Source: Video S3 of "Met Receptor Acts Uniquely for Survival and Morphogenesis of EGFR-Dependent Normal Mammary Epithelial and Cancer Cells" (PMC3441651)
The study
The authors use growth factors and receptor kinase inhibitors on cultured mammary epithelial cells and ErbB2 mouse mammary tumour cells, to ask what EGFR and Met (the HGF receptor) each contribute to growth, survival and morphogenesis.

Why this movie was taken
It compares the two ligands given alone or together, with no inhibitor. MCF-10A cells (non-tumorigenic human breast epithelium, which grow as compact islands) were kept overnight in medium with 5% horse serum and no added growth factors, then treated (10 ng/ml). Four labelled panels: Ctrl (top left), EGF (top right), HGF (bottom left), EGF+HGF (bottom right). Transmitted-light greyscale images, no fluorescent marker; 2D culture, 50x magnification. Methods give 5 min intervals; the caption says 6 h, but the printed clock runs from 0 to about 31,140 s (about 8.65 h). The scale bar in each panel appears to read 500 µm.

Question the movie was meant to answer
How do cell islands and the area they cover change over time in each of the four conditions, and do the conditions differ?

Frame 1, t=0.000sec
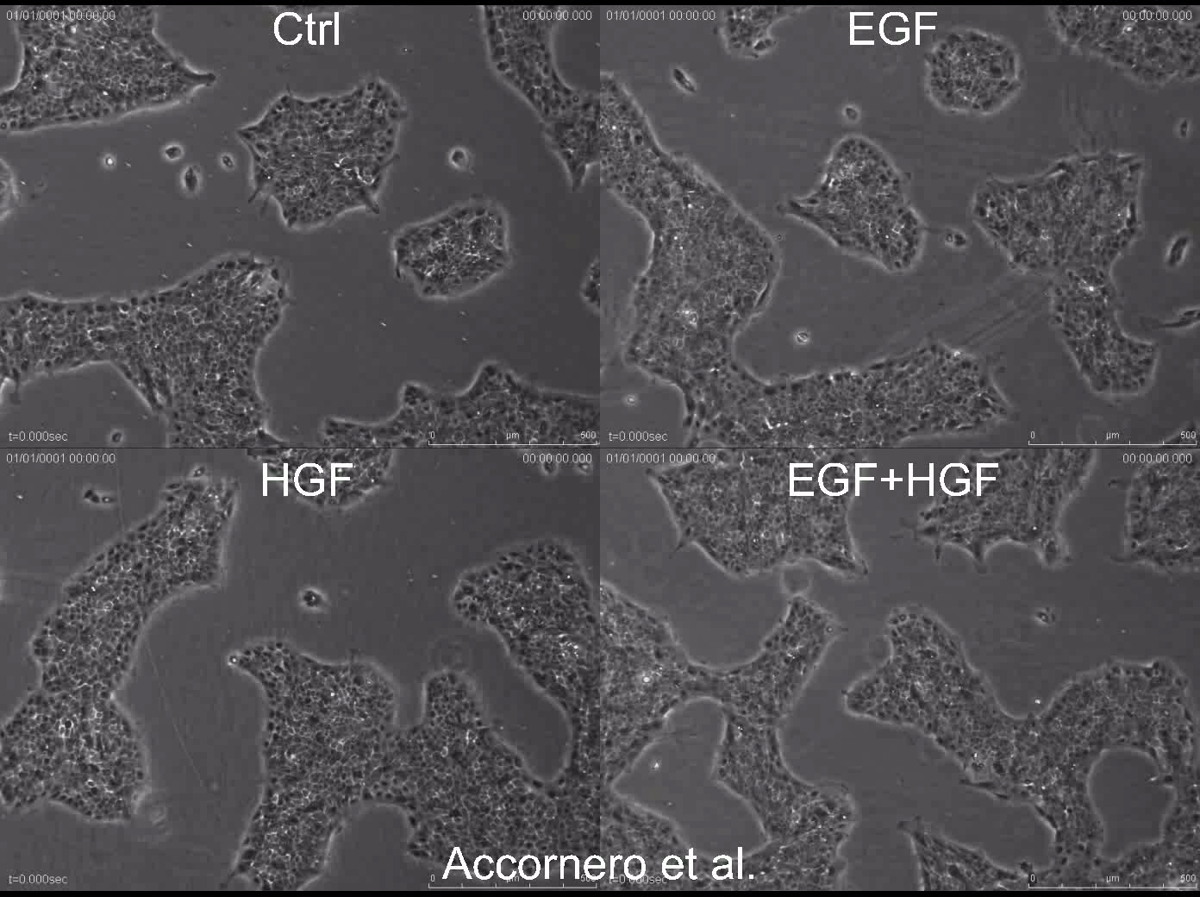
MCF-10A cells are non-transformed breast epithelium that hold one another through cadherin-based junctions and so grow as cohesive sheets. Their spreading depends on how that adhesion, along with cortical tension, balances against the lamellipodia of cells at the free edge. EGF acts through EGFR and HGF through Met. Both receptors are tyrosine kinases feeding Ras–ERK, PI3K and Rac, and in other epithelia HGF can "scatter" colonies by loosening junctions and driving migration. The experiment asks whether each ligand alone, or the pair, makes islands expand, break up or stay put.

After a night without added growth factors, the cells sit in a quiet, compact state in all four conditions. They are small and tightly packed, and phase-bright borders outline many of them. Island margins are mostly smooth and haloed, which suggests a thick, contracted edge, and no broad, flat lamellipodia are evident. Pointed corners on some islands, including controls, are probably sites of tension or residual adhesion. Only a few single cells lie in the open substrate, so scattering has not begun.

The islands differ before any response: several control and EGF islands are isolated, while those given HGF or both ligands are larger and more connected. Each condition is therefore best judged against its own starting area.

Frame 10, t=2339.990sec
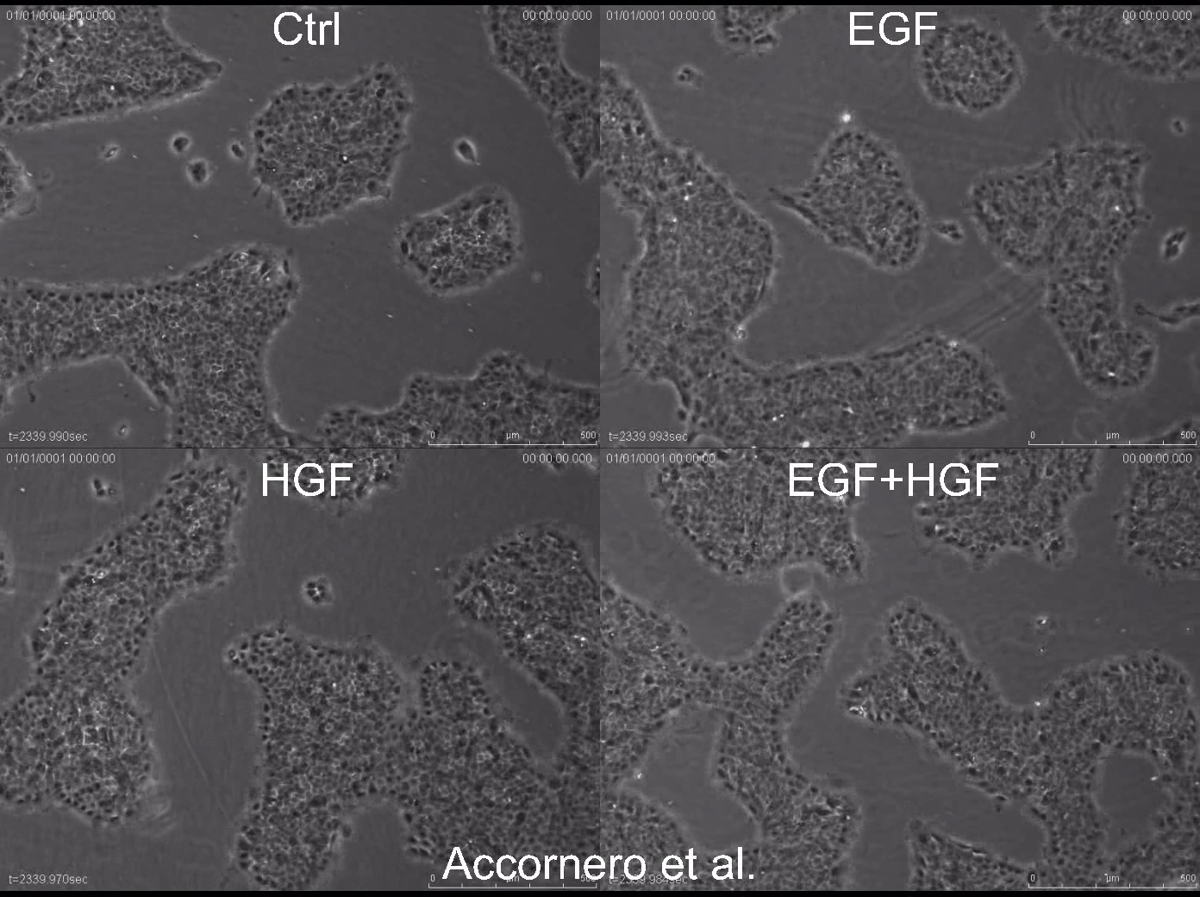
Within 39 minutes, island edges relax and begin to spread in every condition while the cells stay joined. With EGF+HGF, the taut, bright-edged margins become lower and fuzzier, mostly by about 15 minutes, and the spiky points shrink. Rim cells edge into bare substrate, so the enclosed gaps narrow slightly. HGF islands gain most, covering about 10% more area and filling the clefts between lobes. With EGF, cells look flatter and margins softer, but the gain is only about 5%.

Receptor signalling through PI3K and Rac probably contributes, building lamellipodia and flattening rim cells. Minutes are too short for growth by division to explain it. Focus drift could soften the edges and inflate the apparent gain, but it would not narrow the gaps.

Control islands also lose their points, put out a thin fringe and gain about 6%, as much as those given EGF or both ligands. This first spreading is therefore not specific to either ligand; it may reflect recovery from handling or a response to the medium change. Only HGF stands somewhat apart so far, and no cells visibly scatter.

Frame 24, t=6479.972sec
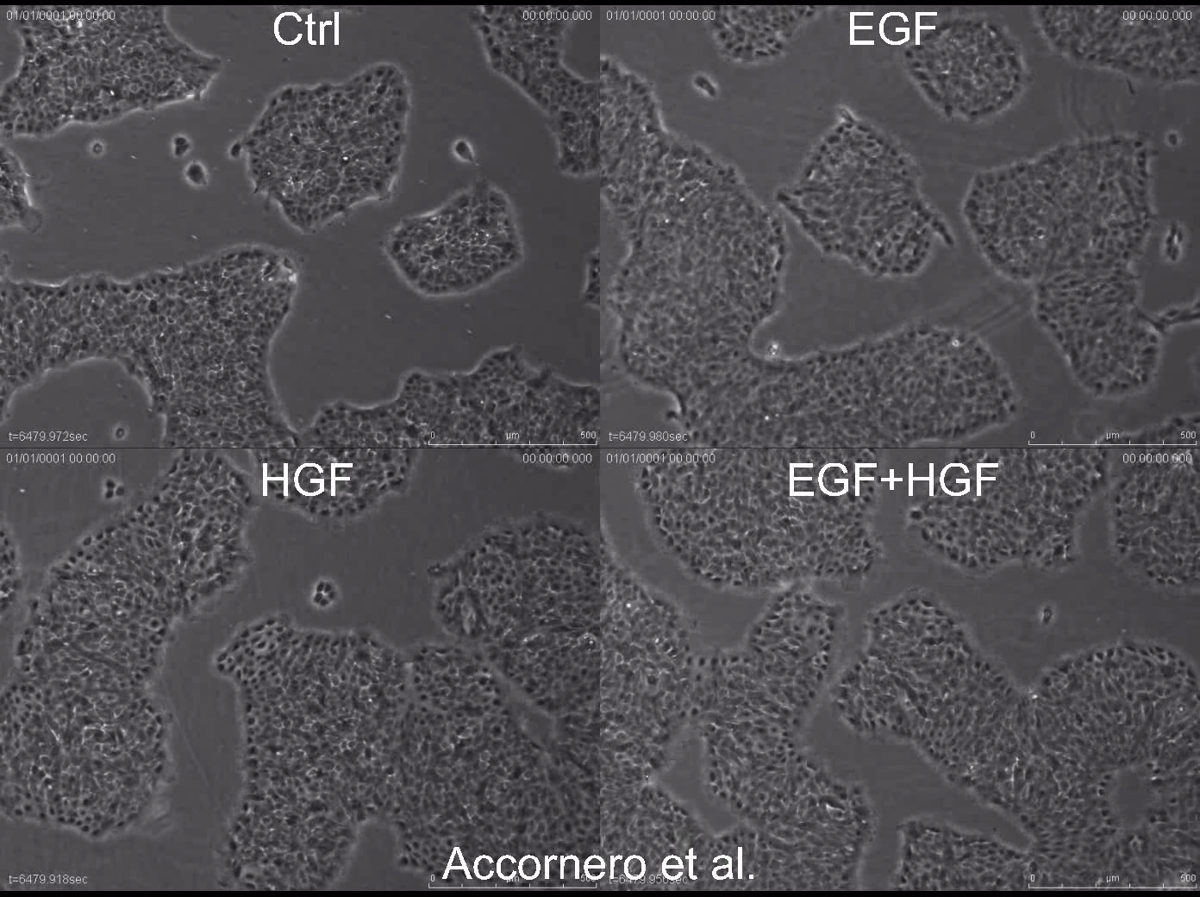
By 108 minutes the ligand-treated sheets are spreading collectively and faster than controls. With EGF+HGF, rim cells advance from opposing edges: the enclosed gaps shrink steadily and facing islands come close to touching, joined by what look like thin lamellae. HGF islands also move forward, filling most of the long cleft between lobes. EGF islands fill concavities and broaden narrow waists. Since 39 minutes the area covered has grown by roughly 20% with both ligands and 15% with either alone. Free edges advance at about 17–20 µm per hour with HGF, alone or paired, and 13 µm per hour with EGF.

Cells behind the edge look larger, and many in the EGF+HGF sheets are elongated, which suggests flattening and coordinated crawling, probably by Rac-driven protrusion. In MDCK islands too, HGF's extra area followed cell size rather than cell number (PMC5379206).

Control islands still gain about 7%, advancing at 5–7 µm per hour, and the lower sheet bridges to its neighbour, yet their cells stay small and cobblestoned. Ligand therefore speeds expansion rather than permitting it. HGF has not scattered the islands, and the pair is no clearly faster than HGF per length of edge.

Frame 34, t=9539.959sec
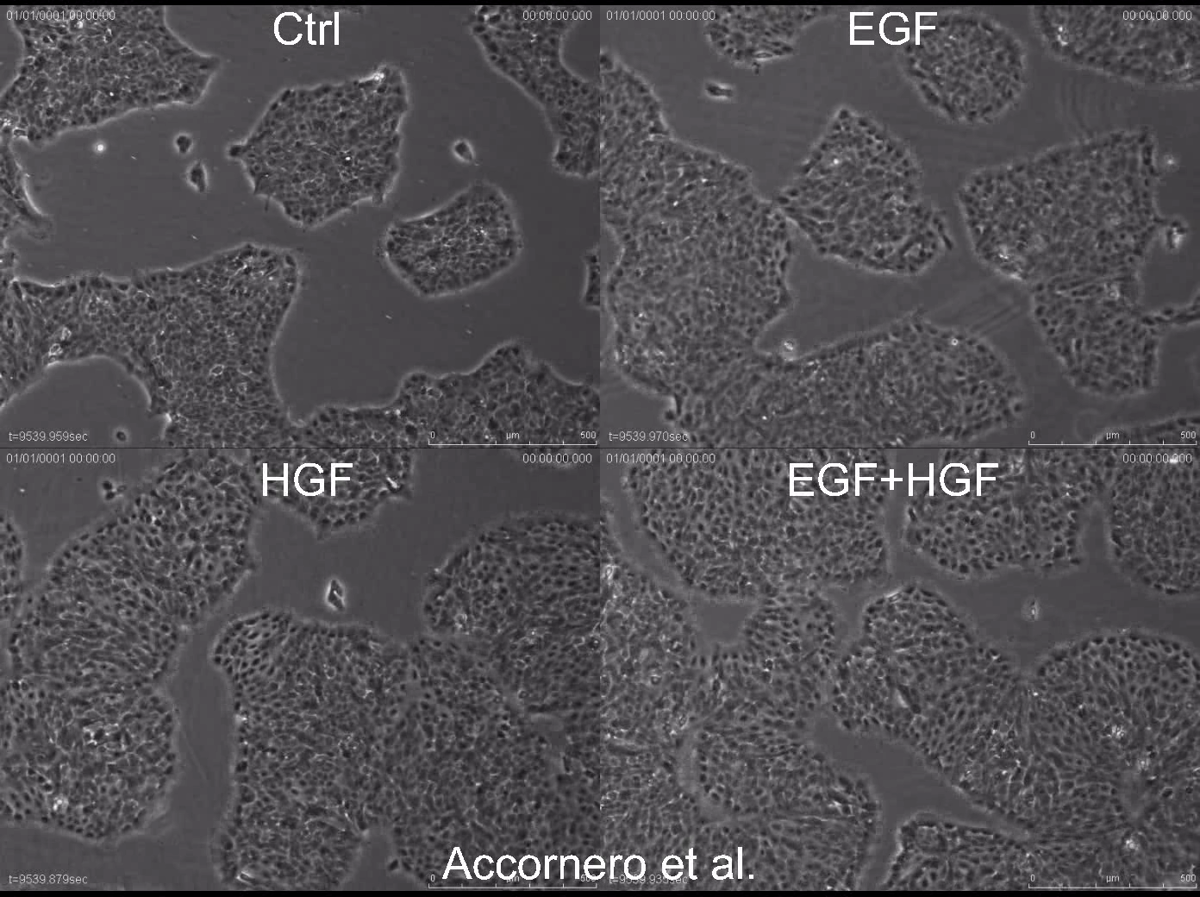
Under EGF+HGF, collective spreading has now turned into fusion of separate islands by 159 minutes. Rim cells from facing islands meet, the narrow channels between them seal at several points, and the small enclosed holes close or shrink to slits. The cells stay packed where fronts meet, with no obvious piling up, so protrusion probably stops on contact as new cadherin junctions form. That would join the islands into one sheet.

HGF alone does much the same: the cleft between lobes is almost gone, and the open corridor narrows from both sides as cells behind the rims loosen their packing. EGF islands advance less, but the large sheet has now reached its smaller neighbour. Both HGF conditions still advance as sheets, which further weakens a scattering response here.

Control islands gain only about 2% in this interval, yet one of them creeps along and makes contact with the sheets on either side, so joining neighbours does not require added ligand. Other control margins remain concave between pointed corners, consistent with edge tension outweighing protrusion. An added effect of EGF over HGF remains unproven, since the gaps started at different widths.

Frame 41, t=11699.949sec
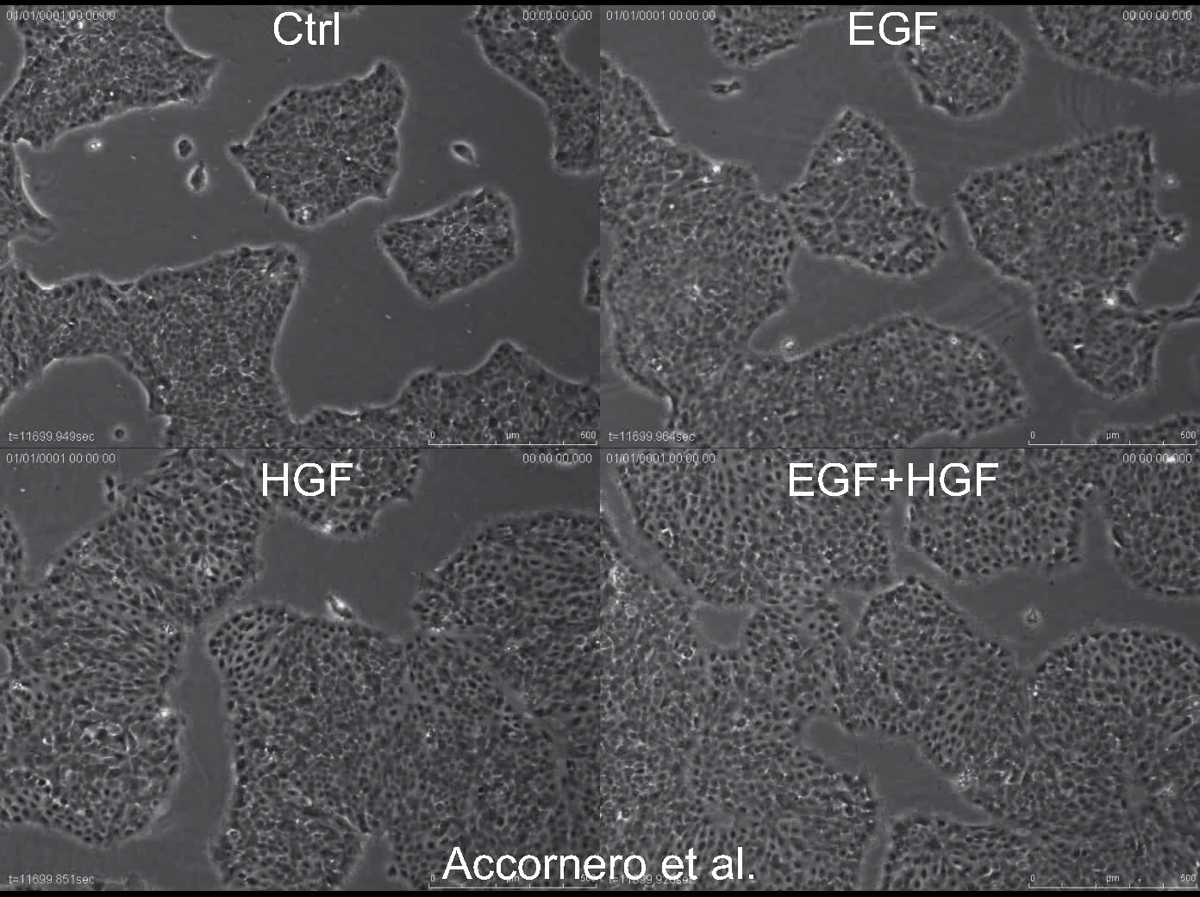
Sheets given HGF, alone or with EGF, keep closing the space between them, now by slow steady advance. With EGF+HGF, the arc-shaped slit inside the lower sheet has sealed into continuous epithelium with little visible seam, while the trapezoid gap shrinks from its sides. With HGF, the last cleft between lobes is nearly filled and the corridor's upper neck tightens as rims approach. Cells behind stay spread and joined, so crawling and flattening remain the probable drive. The HGF front also meets a spindle-shaped loner, which stays elongated and tilts over to lie against the rim.

EGF islands add almost no area. Their early expansion may have been limited, perhaps because EGFR signalling faded through receptor internalization, though nothing here measures that.

Control islands only remodel: the smallest becomes more angular and concave-sided, consistent with contractile edges. Beside them, one isolated control cell divides: it stays a bright ball for about 25 minutes and then splits into two. Division therefore occurs without added ligand, and bright rounding can be mitosis in this culture. HGF so far sustains spreading better than EGF; added benefit from the pair is unresolved.

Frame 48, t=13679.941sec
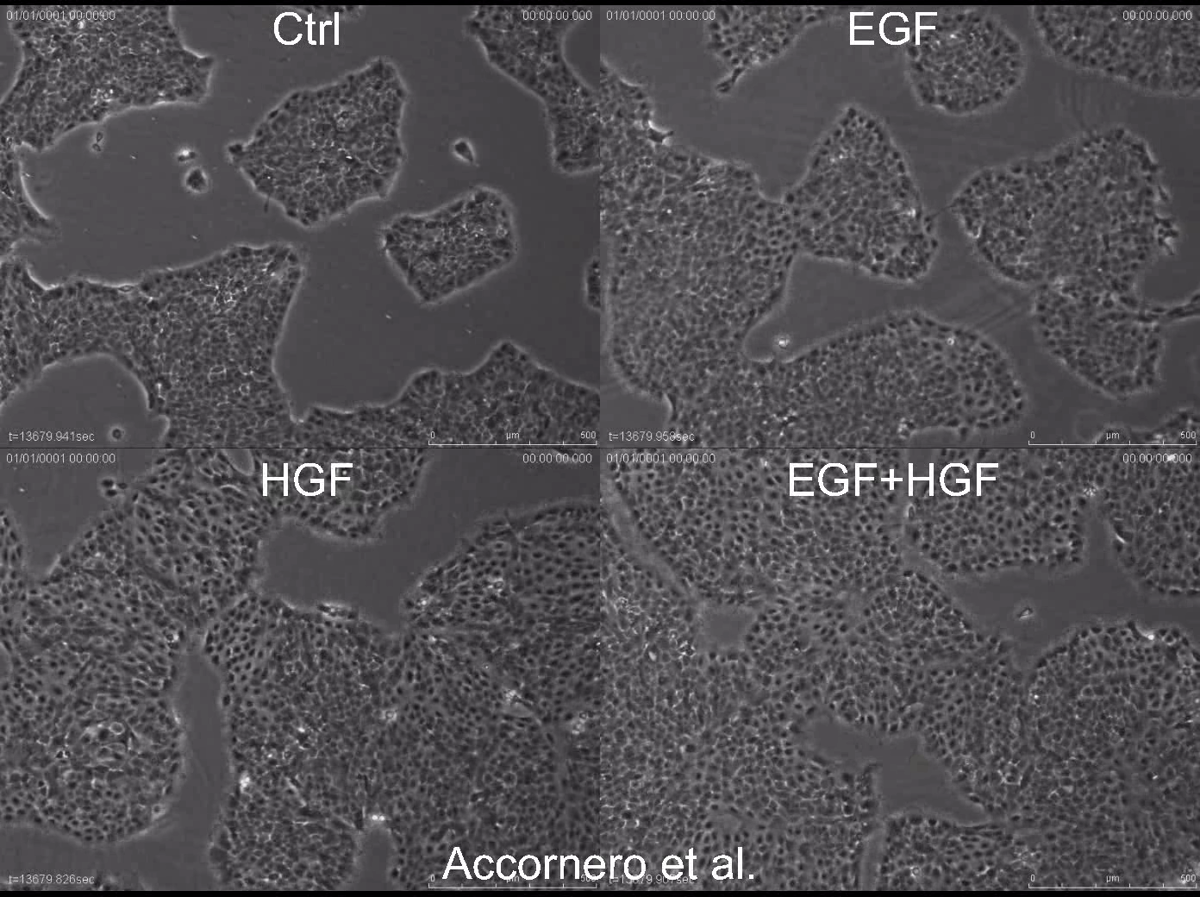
With HGF, the sheets on either side of the corridor have now met at its upper neck by 228 minutes. Rim cells bridge the last few cell widths, cutting the corridor off from the open space above, while its wider part narrows only slightly. Cells behind the new bridge remain spread and joined, which fits traction-driven crawling followed by new junctions. The lone cell at the front now lies along the margin, still bright, so the sheet has reached it, but its integration is uncertain. Several bright, rounded cells or clusters also appear within the sheet; they could be dividing or being extruded.

EGF+HGF sheets consolidate similarly: channels between the upper and central islands are largely sealed, and the remaining pockets shrink slowly.

EGF islands mainly remodel. The triangular one draws in a ragged corner while its contact with the large sheet broadens, and the right-hand one rounds up, suggesting tension and adhesion without much net protrusion. Controls barely change.

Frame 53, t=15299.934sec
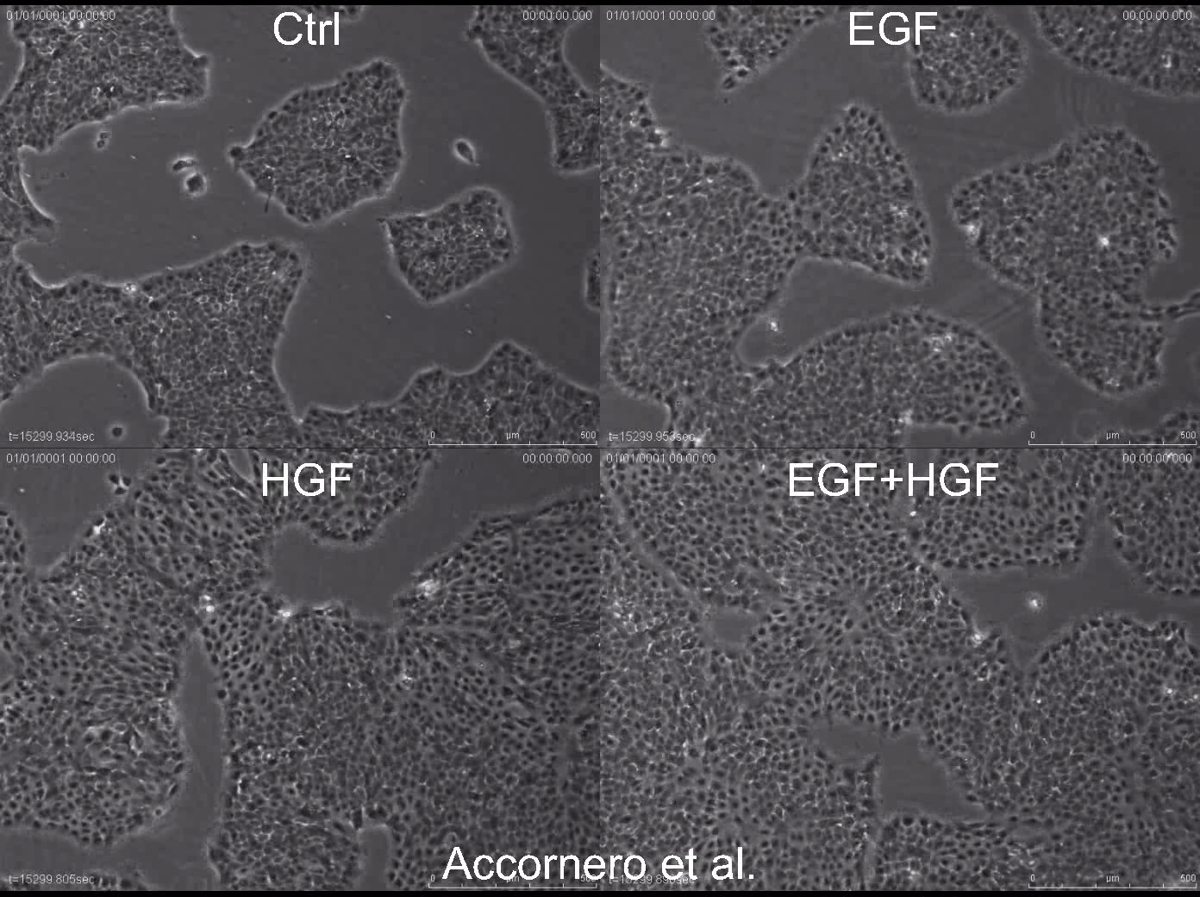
HGF-treated sheets keep gaining ground collectively, but slowly. At 255 minutes the epithelial bridge formed earlier across the corridor's neck holds, and the corridor beneath it narrows a little. The sheets around the open space above also advance slightly. Behind that front, many cells are elongated and lined up toward the free edge, which suggests that traction reaches several rows back through intact junctions. Bright clusters now persist along this margin while others inside the sheet fade. Some may be dividing and others dying or being extruded, but neither would explain the broad advance.

With both ligands, the smallest pocket shrinks fastest, while the larger gaps lose only thin strips. The lone cell in the trapezoid gap has rounded up, perhaps for mitosis or detachment.

EGF islands pull in ragged projections and smooth their margins with little net gain, consistent with edge contraction balancing protrusion. Control islands keep nearly the same area. The separation between HGF-containing and other conditions therefore persists, without scattering.

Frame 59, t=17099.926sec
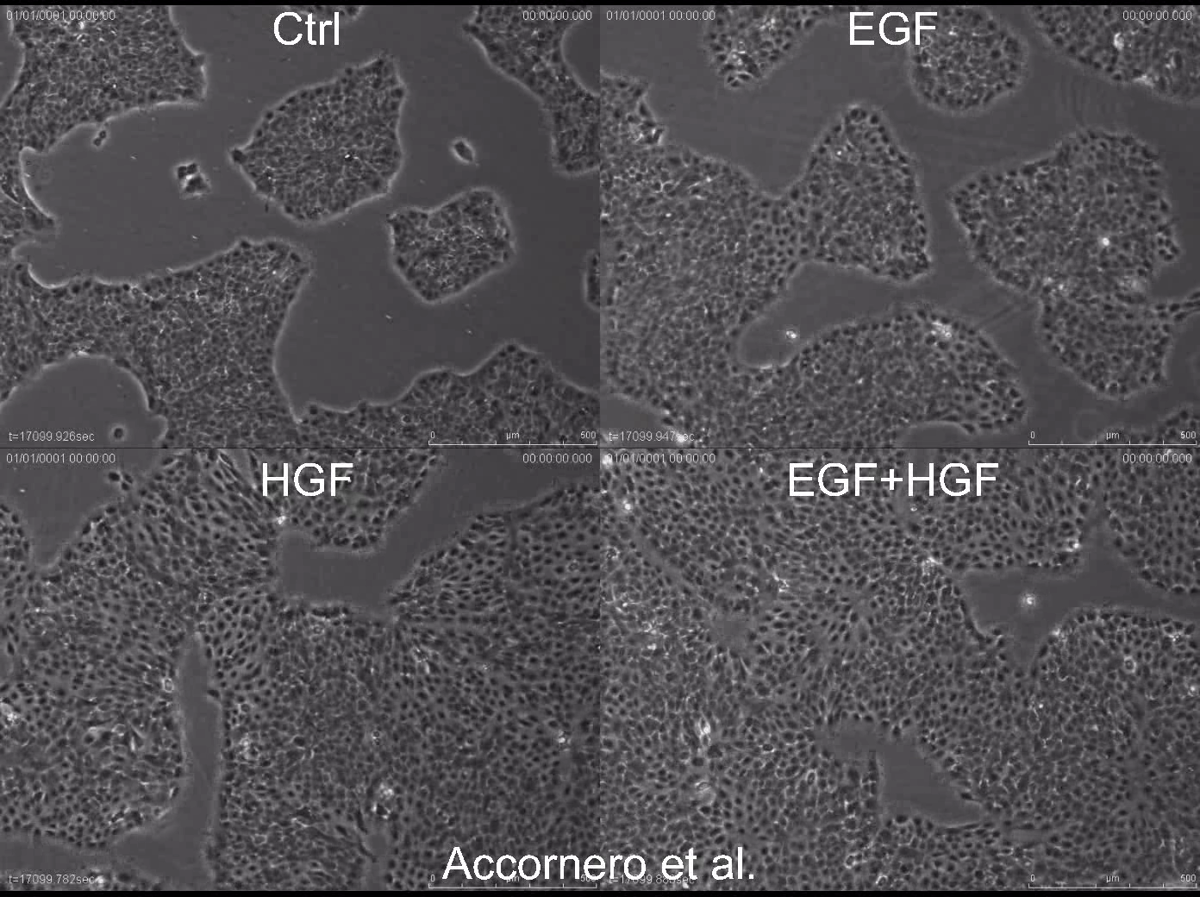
Sheets containing HGF keep closing gaps as cohesive epithelium through 285 minutes. With EGF+HGF, rim cells seal the smallest pocket almost completely, and the blunt end of the trapezoid gap and the lower tail of the large pocket also fill. With HGF, the corridor and the open space above each lose roughly a fifth to a quarter of their area, and a small inlet at the sheet's lower edge shrinks. Spread cells behind these fronts remain joined, still pointing to crawling and flattening.

The bright clusters along the HGF margin mostly disappear while the front stays intact. The loner that the front had reached is now hard to tell from other dark rim cells, so it has probably joined the sheet. The loner in the trapezoid gap relaxes into a dimmer oval and then rounds up again, so it is alive and cycling between attachment and contraction, with no division seen.

EGF islands start to gain slightly as the notch beneath the triangular island narrows. The smallest control island draws its upper margin inward between pinned corners, probably because edge contractility still outweighs protrusion without ligand.

